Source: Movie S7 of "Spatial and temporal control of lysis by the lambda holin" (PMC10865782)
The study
The authors use phase-contrast and fluorescence time-lapse microscopy of single Escherichia coli cells carrying lambda prophages to study how the phage's lysis proteins act on the layers of the cell envelope.

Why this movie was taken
It tests thioflavin-T (ThT) as a reporter of inner membrane permeability. ThT is a small, water-soluble dye that fluoresces on binding RNA and DNA. It was added (10 µM) when the prophage was induced by a heat shift. The strain is probably MG1655(λ900), with all lysis genes intact; the caption does not name it. Single panel: phase contrast (grey) merged with the CFP channel (ThT, apparently shown in green). The methods give 2 frames/s for ThT imaging at 37°C. The printed "Phase" and "CFP" counters run from 0 to about 80 without a unit, so the real duration is uncertain. The blurred scale label appears to read 1 µm.

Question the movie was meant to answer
Does ThT fluorescence in the cell change during the recording, and if so, when and where relative to any change in the cell's appearance?

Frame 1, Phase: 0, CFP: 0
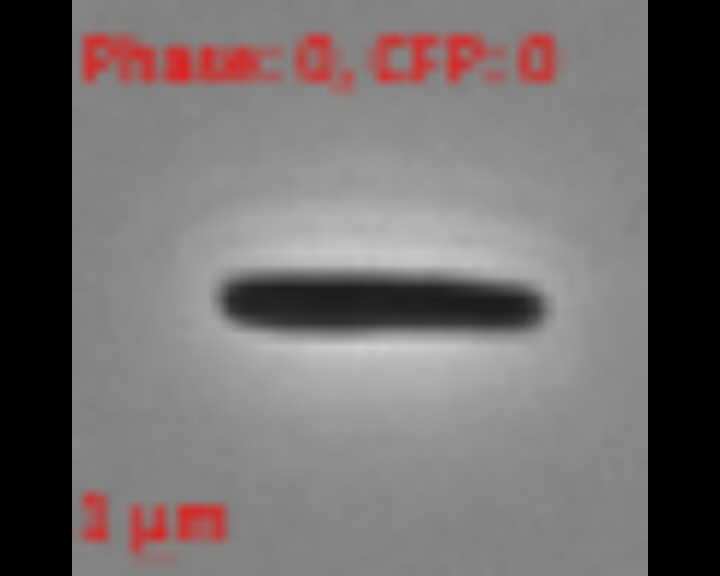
This is a single *E. coli* lysogen, in which heat inactivates the prophage's repressor and starts the lytic programme. Its envelope has three layers: the inner membrane, which holds the ion gradients and retains the cytoplasm; the peptidoglycan wall, which resists turgor; and the outer membrane, which also bears load.

From other work, lambda dismantles them in order. The holin S105 builds up harmlessly in the inner membrane, restrained by its antiholin S107, then abruptly forms micron-scale holes. The endolysin R escapes through these holes and cuts the wall, and the spanins Rz and Rz1 then disrupt the outer membrane, probably by fusing it with the inner one. ThT tests the first step: an opened inner membrane should let more dye reach the RNA and DNA, which would brighten it. ThT is also cationic, so in other bacteria its uptake tracks membrane potential, and a signal change need not mean holes alone.

At the start the cell is still intact. It is a straight, uniformly phase-dark rod with smooth sides and rounded poles, so it retains its dense cytoplasm and its wall still sets its shape. No ThT signal is visible above the phase image, consistent with little dye bound to nucleic acid. The frame cannot show how much holin has accumulated.

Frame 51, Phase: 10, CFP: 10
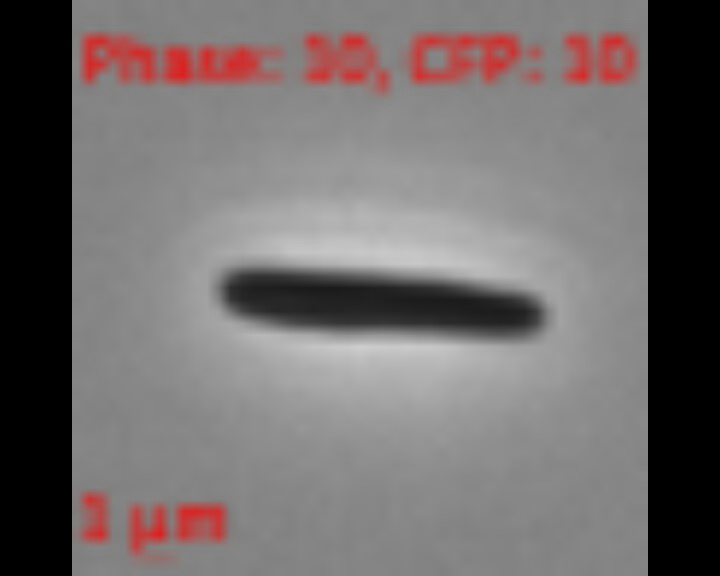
The cell's envelope still holds through clock 10. The rod keeps its length, width and even phase-dark interior, so it has lost no detectable amount of cytoplasm and its wall still resists turgor. No ThT signal rises above the phase image, which gives no sign that the inner membrane has become more permeable to the dye, though a faint signal could be lost in the merge.

The whole cell pivots by a few degrees early in the interval and then stays near that angle. It turns as a rigid body without bending or bulging, so this is probably loose attachment or drift rather than wall damage.

This steady period sets the baseline for both readouts. It fits holin that is still restrained, because in other work the membrane stays energised until the sudden triggering, but the frames cannot distinguish that from a cell with little holin yet.

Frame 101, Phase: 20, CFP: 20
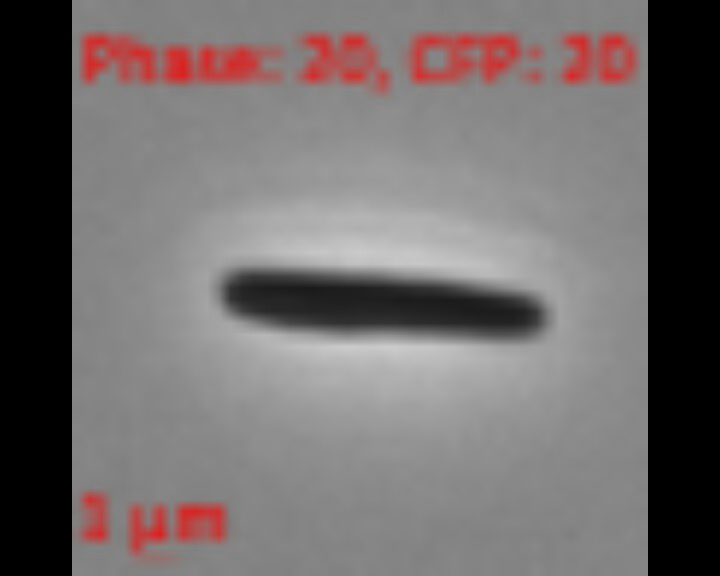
The cell remains intact through clock 20, with no visible sign that its inner membrane or wall has been breached. The rod keeps its dimensions, smooth sides and even phase-dark interior, so turgor is still held by an uncut wall and the cytoplasm has not measurably thinned. No ThT signal appears along the cell or at its poles, so dye access to RNA and DNA has not risen detectably.

The rod rocks a few degrees toward level and then back, without bending. The reversal strengthens the case for a loosely held cell over progressive wall damage.

A small, stable hole in the membrane would probably have let ThT build up gradually over this period, so the flat signal argues mildly against a slow leak. It remains compatible with holin accumulating without yet triggering, but the frames do not show holin itself.

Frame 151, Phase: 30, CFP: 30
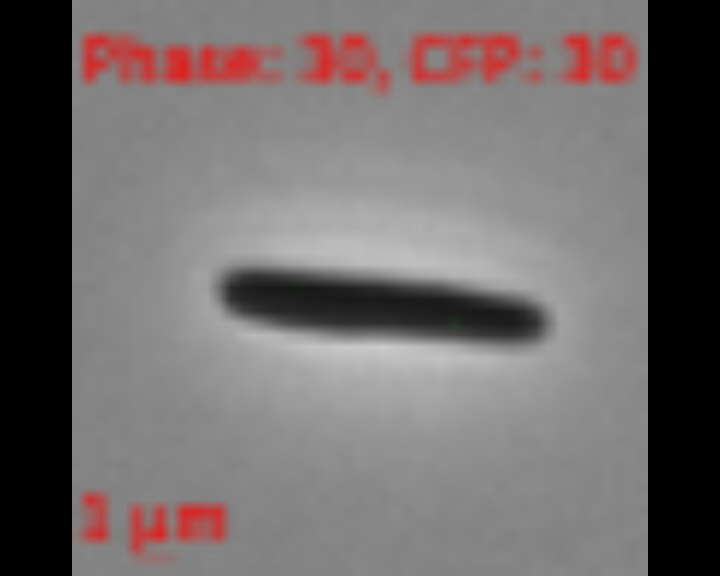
The cell may be giving its first hints of ThT binding from clock 27 to 30, while its wall and cytoplasm still look intact. No signal appears inside the rod until almost 27. Isolated specks then flash on at roughly half of the moments, usually one or two at a time and mostly at shifting places; the brightest comes at 27, and the one at 30 is barely above the dark interior. There is no steady rise yet. No comparable specks appear in the much larger area of medium over this time, so noise alone is an unlikely explanation; noise riding on a very weak, cell-wide signal would look like this.

More dye could be reaching RNA and DNA because the inner membrane is opening, or because its potential is changing. A speck need not mark a hole, because a small dye spreads quickly through a cell this size.

The rod becomes about 1% longer and 2-3% wider near 22-25; the width then returns by 28 while the length stays. This could be slight swelling, but a small focus change could produce it too. Endolysin has caused no visible wall failure. The cell again rocks to level and back without bending, as a loosely held cell would.

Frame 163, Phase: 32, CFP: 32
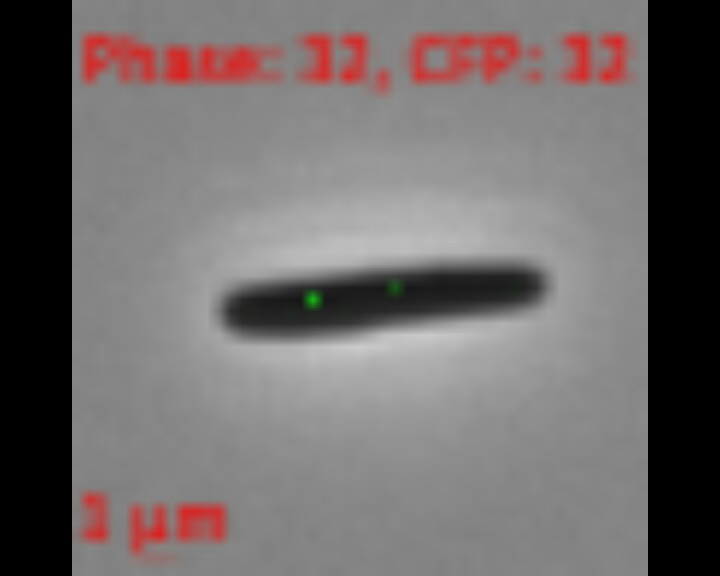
The cell's ThT signal is now becoming sustained, so more dye is probably reaching its RNA and DNA while wall and cytoplasm still look intact. The sporadic specks of 27-30 give way to specks inside the rod at nearly every moment through 32, first one at a time, then about three, and brighter by the end. This makes noise alone a weaker explanation still, although one faint speck outside the cell at 32 shows that some noise does cross the threshold.

The specks change position from moment to moment along the rod, so they probably mark no fixed holes or dye-binding sites. A weak, cell-wide rise just reaching the display threshold would look like this. Holin opening the inner membrane could cause it, but so could greater potential-driven uptake. Holes would collapse the potential, so a rise after that collapse would favour permeability; this movie does not measure potential.

The rod stays straight and dark, and its length and width change by less than 1%, so endolysin has caused no visible wall failure. Its larger swing at the end is again rigid.

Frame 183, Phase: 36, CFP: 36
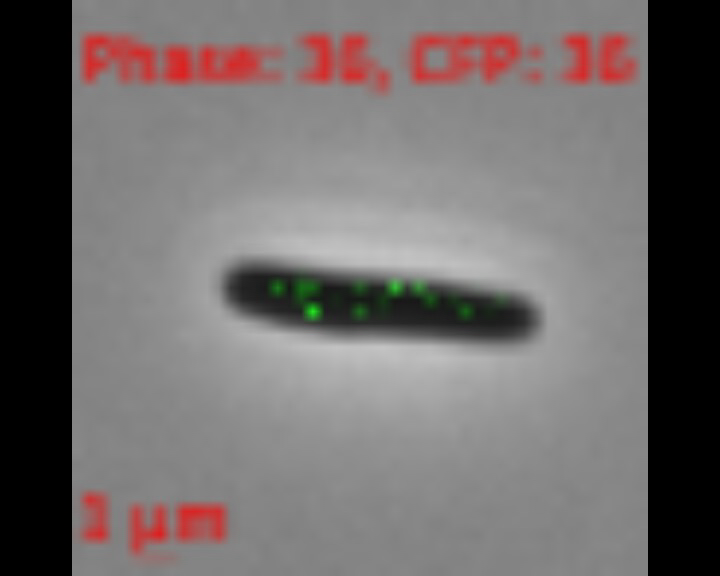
The cell's nucleic acids are binding more ThT along most of its length, and its wall is beginning to lose its fixed rod shape. After a dip at 33 to only a few faint specks, ThT rises unevenly to a dozen or so at 36, some merging into patches. Isolated specks still cross the threshold outside the rod, but the excess inside is now too large for noise alone.

The specks still shift and show no front moving from a pole or one fixed site. That strengthens the case for a cell-wide rise, as expected if dye spreads through the cytoplasm faster than it enters. Holin holes could admit it, probably with the outer membrane slowing entry, but a potential-driven uptake change remains possible.

The rod stays dark but becomes about 3% shorter and 5% wider from 32 to 36, well beyond the steadiness of the earlier baseline. Opposite changes in length and width argue against simple focus blur or shrinkage from water loss. They fit a wall that endolysin has begun to cut, so that internal pressure can push the rod toward a rounder shape. ThT became sustained before this change was measurable, though the two have different detection limits. The cell's wider rocking, finally reversing its tilt, reveals no bulge or break.

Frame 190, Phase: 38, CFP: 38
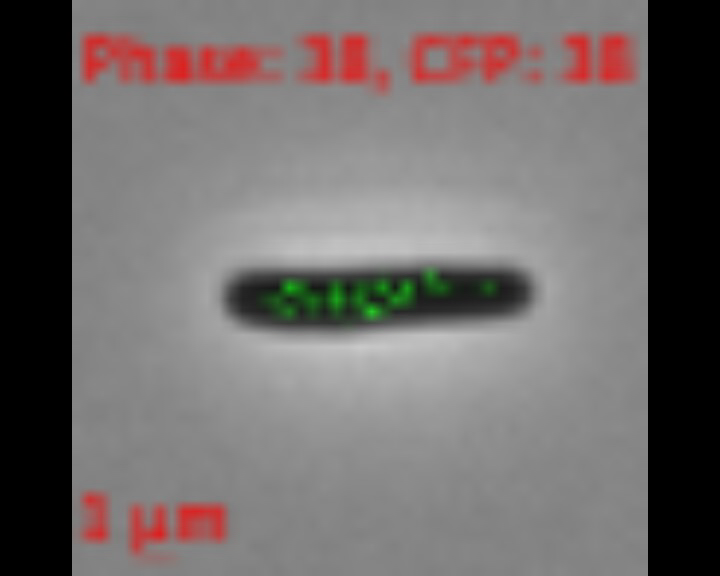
The cell's nucleic acids continue to take up ThT while its wall yields further. Separate specks at 36 give way, unevenly, to denser merging patches across much of the rod by 38. The sustained rise fits continued dye entry, plausibly through holin holes, but potential-driven uptake is not excluded.

The signal is usually sparser near the poles. More RNA and DNA in the cell body, or less cell depth at the tapered ends, could explain this. By 38 ThT is denser in one half, but the balance has shifted between moments, so this does not locate a hole.

The rod stays phase-dark, so no large loss of cytoplasm is visible. It is another 3% shorter than at 36, about 6% shorter than at 30, and about 8% wider than at 30. The widening runs along most of the length, so the convex side near midcell is part of a whole-cell change, not a local bulge. The outline keeps nearly the same area, so the estimated volume has not fallen; a turgor drop alone should make the cell narrower as well as shorter. Cutting of the wall by endolysin, with the contents still under pressure, is the likelier cause.

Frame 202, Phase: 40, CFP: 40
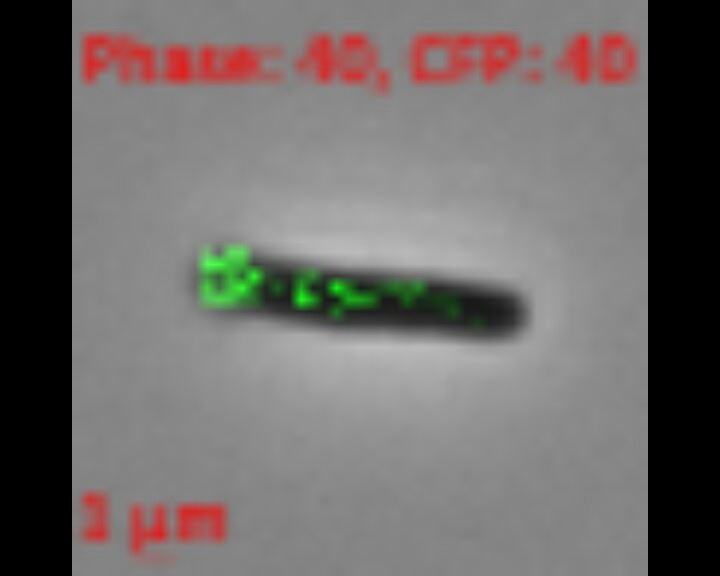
The cell's envelope has just failed at one pole, and nucleic-acid-rich contents are pushing out there. Until late in clock 40 the rod is dark and closed, with ThT spreading as merging patches. It also shortens ever faster, by about 7% from 38 and 12% from 30, while widening to about 15% above its starting width. Water loss first makes *E. coli* narrower (PMC3325977), so falling turgor does not explain this. A wall cut by endolysin while the contents remain under pressure does: the rod is rounding up.

Then, between two consecutive moments, that pole loses its dark, rounded cap and becomes a paler, slightly wider mass. About a third of the ThT signal now lies there, although the cell's total barely changes. The pole therefore lights up mainly because dye-bound RNA and DNA move into it, not because new dye suddenly binds; the paler background also exaggerates it. The remaining rod narrows by about 7-8% at once, as if released pressure had been stretching the weakened wall. The frame cannot show whether outer membrane still encloses the mass. The rod swings abruptly, perhaps recoiling.

The rest remains dark and rod-shaped, so much cytoplasm is still inside. ThT therefore rose, and the cell shortened and widened, before the rupture.

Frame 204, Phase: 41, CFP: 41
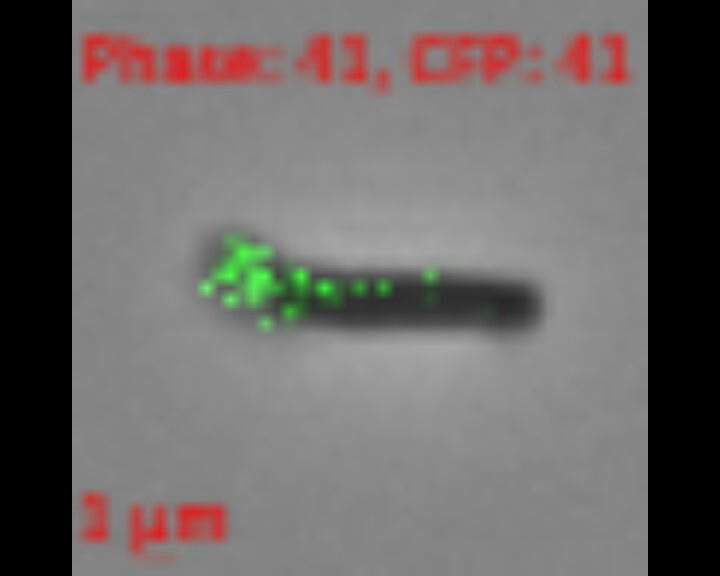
The cell is now emptying through its broken pole. The mass there swells to about one and a half times its earlier width and becomes a hazy grey body, darker than the medium, so it holds expelled cytoplasm. As it grows, the rest of the rod fades from near-black to grey and its surrounding halo dims, as expected if protein and ribosomes leave along its whole length.

ThT follows the same direction. It is still patchy along the rod at first, then falls to a few specks, mostly near the rupture, with almost none toward the intact pole. RNA and DNA are probably moving out with the cytoplasm, although a focus change as the rod swings could dim some signal. The fall within the rod is therefore loss of dye-bound contents, not resealing of the membrane.

The far end keeps its rounded rod shape, so wall failure remains local. Residual turgor probably drives this fast outflow. The mass's soft edge leaves open whether outer membrane still encloses it.

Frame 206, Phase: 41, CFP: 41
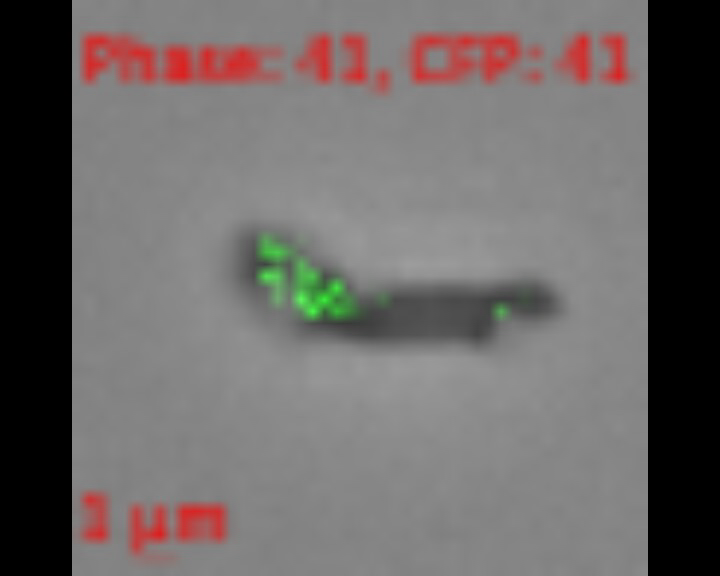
The cell's emptying continues, and its envelope now seems to be failing at the other end too. The rod fades from near-black to mid-grey and its bright halo weakens, so protein and ribosomes are still leaving the cell body. ThT almost disappears from the rod, leaving nucleic-acid signal mainly in and just behind the expelled mass. That signal first stays dense, then dims and breaks up as the mass stretches into an angled, tapered body, probably because RNA and DNA are spreading out.

Near the previously intact pole, a faint irregularity on one side becomes an abrupt step, and the tip beyond is narrower and offset. Endolysin acts wherever it reaches wall, so a second weak site is plausible, but a deflated envelope could also buckle there; video compression of a moving cell may sharpen the step. My earlier view that wall failure remains local is therefore less secure. No ThT-rich mass emerges at this end, so a second outflow is not shown.

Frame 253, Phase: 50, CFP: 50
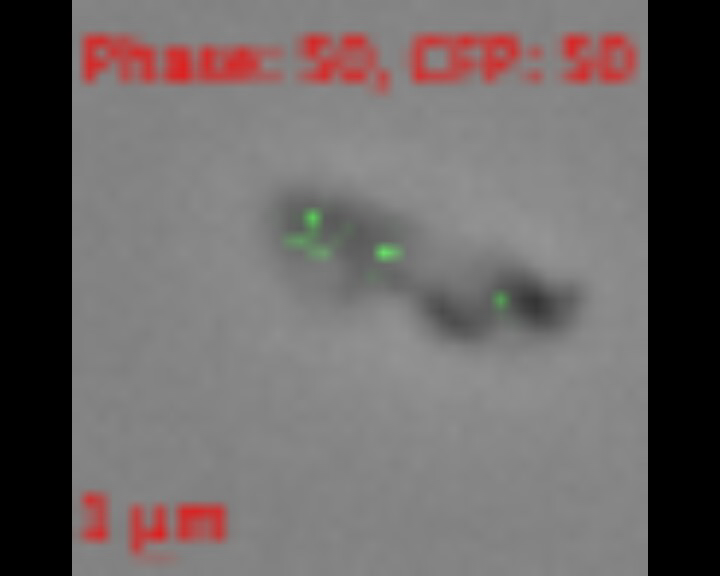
The cell's wall no longer holds a rod: the cell body collapses into a thin, kinked remnant by about clock 43. Endolysin has probably cut the wall widely enough for the emptied envelope to fold, with no turgor left to support it. The step near the second pole now looks like the start of this buckling, so my suggestion of a second envelope failure there is weaker. By 50 the remnant has two dark patches with a paler stretch between them, probably folded envelope or trapped cytoplasm.

The expelled mass pales and rounds up; at about 42-45 it is a rounded body with a darker rim and paler centre, as a thin membrane sac would look, though its soft edge does not prove one. It stays joined to the remnant and between 43 and 50 swings about that junction by roughly 25 degrees, so the link is flexible. Free protein should disperse quickly over a micron, so membrane or tangled DNA probably holds it together.

ThT falls by about three-quarters between 41 and 43, then slowly to shifting specks, mostly in the mass. Dilution of RNA and DNA explains this best, though bleaching or defocus may contribute.

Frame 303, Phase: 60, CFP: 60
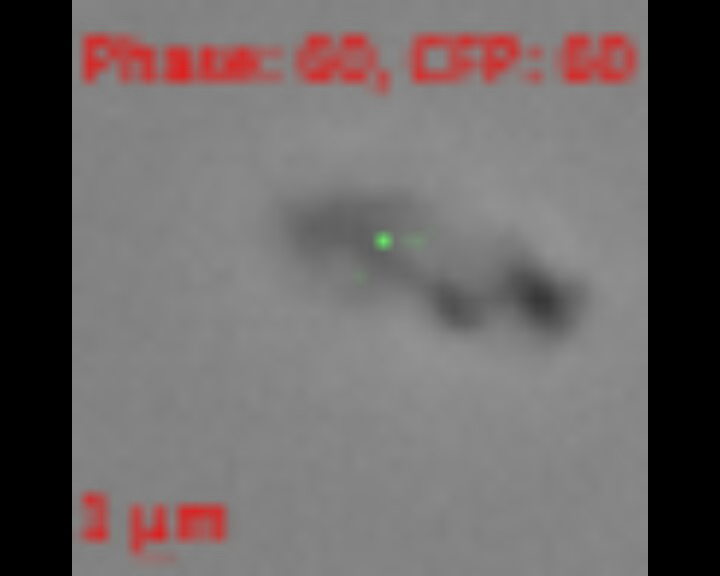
The lysed cell is now a nearly static ghost, so the fast phase of envelope failure and emptying is over. The expelled mass stays joined to the kinked remnant throughout, paling only slightly. Unbound protein would be expected to diffuse away long before this, so its persistence strengthens the case that membrane, tangled DNA or both hold the mass together. The remnant keeps its two dark patches. The one nearer the mass looks a little smaller and paler, and the far one tilts late in the interval, as limp envelope might when it settles or jostles without turgor.

ThT remains sparse. It nearly vanishes by 54, then a few shifting specks return, mostly in the mass and sometimes beside the far patch, so this looks like flicker at the display threshold rather than renewed binding. With the envelope open, dye access is unlikely to be limiting; too little concentrated RNA and DNA probably is. ThT therefore reports permeability only while the cell still retains its nucleic acids.

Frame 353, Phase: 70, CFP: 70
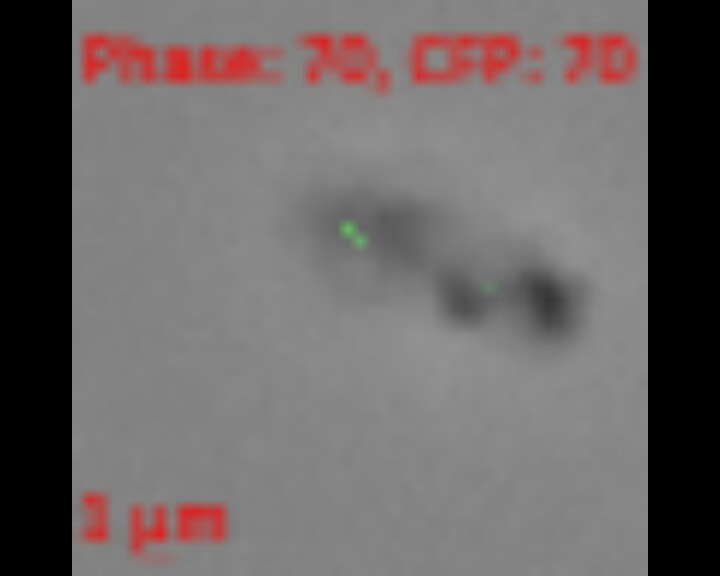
The lysed cell stays a limp, connected ghost, and the main change is a slow rearrangement inside the expelled mass. Its densest part lies toward the outer end at 60 but nearer the remnant by 69-70, while the outer end pales and its edge draws in slightly. Soft material held by membrane or tangled DNA could shift this way through thermal motion or gentle flow, with some loss of protein from the outer end. A small change in focus or tilt could also contribute. The remnant keeps both dark patches and only jostles slightly, so no further envelope failure is evident.

ThT remains at zero to six specks that change place and brightness, with at most a slight decline. Nearly all fall on or beside the cell's remains; only a few faint ones lie in the much larger area of open medium. This refines my flicker explanation: the specks still flicker at threshold, but probably above weak dye binding to leftover RNA and DNA, most often in the mass. The cell therefore shows no second rise in ThT.

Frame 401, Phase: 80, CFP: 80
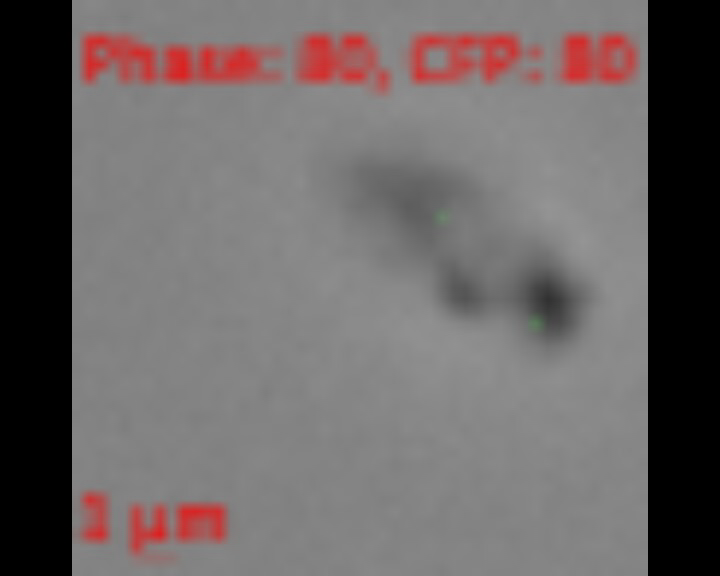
The lysed cell remains a connected ghost, and its expelled mass swings again about its junction with the remnant. The mass keeps its place until about clock 75, then tilts by roughly 10 degrees by 80, while the far dark patch hardly moves; that end is probably still loosely stuck to the surface. A flexible link of membrane or tangled DNA would allow this. The outer part of the mass darkens again by 72, so the paling I partly attributed to protein loss was more likely reversible rearrangement or tilt.

ThT stays at zero to five specks. One at 74 lies in open medium and is as bright as any on the cell, so noise or a freed fragment explains some specks. Per unit area, though, specks remain tens of times commoner on or beside the remains than in the medium, so weak binding to leftover RNA and DNA still explains most of them.

Overall, ThT first appeared as scattered specks at 27-30, rose across the dark cell from about 31-32 and reached its plateau at 40-41, around the polar rupture, then fell as contents escaped. The cell shortened and widened from about 32-34, before it broke. That order fits inner-membrane permeabilisation, then wall weakening, then rupture, though membrane potential was not measured.

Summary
A heat-induced lambda prophage makes the *E. coli* cell produce proteins that open its envelope in layers. From other work, holin holes the inner membrane, endolysin then escapes to cut the wall, and spanins disrupt the outer membrane; without spanins, cells end as spheres bounded by intact outer membrane (PMC5295617). ThT reports dye reaching RNA and DNA.

The cell stayed a phase-dark, turgid rod with no detectable ThT until almost clock 27. Isolated specks at 27-30 were followed by an uneven, cell-wide rise from about 31-32 to 40, which fits the inner membrane becoming permeable. From about 32-34 the still-dark rod shortened, by 12% at 40, while it widened by about 15%, probably because endolysin was cutting a wall still under pressure. Late in 40 the envelope broke at one pole, and a ThT-rich mass pushed out. At 41 the cell body paled and lost ThT as its contents left, and by about 43 it had collapsed into a kinked remnant. To 80 the ghost and the expelled mass stayed joined; the mass swung about the junction at 43-50 and again after 75, with sparse, flickering ThT.

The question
Yes: ThT changed, and its rise preceded visible lysis. The signal was absent until almost 27, sporadic at 27-30, sustained inside the dark rod from about 31-32, and patchy along most of its length by 36-38. Its total levelled off at 40-41. At rupture it moved to the broken pole with little change in the total, so the bright pole is mainly relocated dye-bound nucleic acid. It fell by about three-quarters between 41 and 43. ThT became sustained slightly before the first measurable shape change, but the two have different detection limits.

The movie answers the timing and location clearly for this one cell. Alone, it only partly validates ThT as a permeability reporter: membrane potential was not measured, and the thresholded display hides weak signal. Companion recordings help. A cell with secreted endolysin in place of the normal lysis cassette showed no ThT until it burst, although it shortened by about 12%. A spanin-mutant cell gained ThT before it shortened and rounded, then stayed bright while it kept its contents. Both fit a rise that needs an opened inner membrane, and a fall caused by lost nucleic acid, though each is one cell. The counter's unit is uncertain, so the lead of 8-9 units for the sustained rise, or 13 from the first speck, cannot be converted to seconds.

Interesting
1. The rod shortened and widened before it broke (about 32-40). Its estimated volume did not fall, and the rod narrowed at once by about 7-8% when the pole opened. This points to a softened wall still stretched by pressure, not to falling turgor. I am confident of the shape change, less of its cause. Test: measure length and width in an endolysin-null lysogen with osmotic shifts.

2. The first visible break was at a pole (40). Polar wall might be locally weaker, or endolysin might escape from a nearby hole. A companion cell also broke at a pole, but two cells do not establish a rule. Test: map rupture sites in many cells against tagged holin and endolysin.

3. The expelled mass stayed attached to the remnant from 41 to 80 and had a darker rim at 42-45. Membrane or tangled DNA could hold it, and residual outer membrane might delay release of contents. I am confident of the attachment, unsure of the material. Test: label DNA and outer membrane, add DNase, and compare spanin mutants.

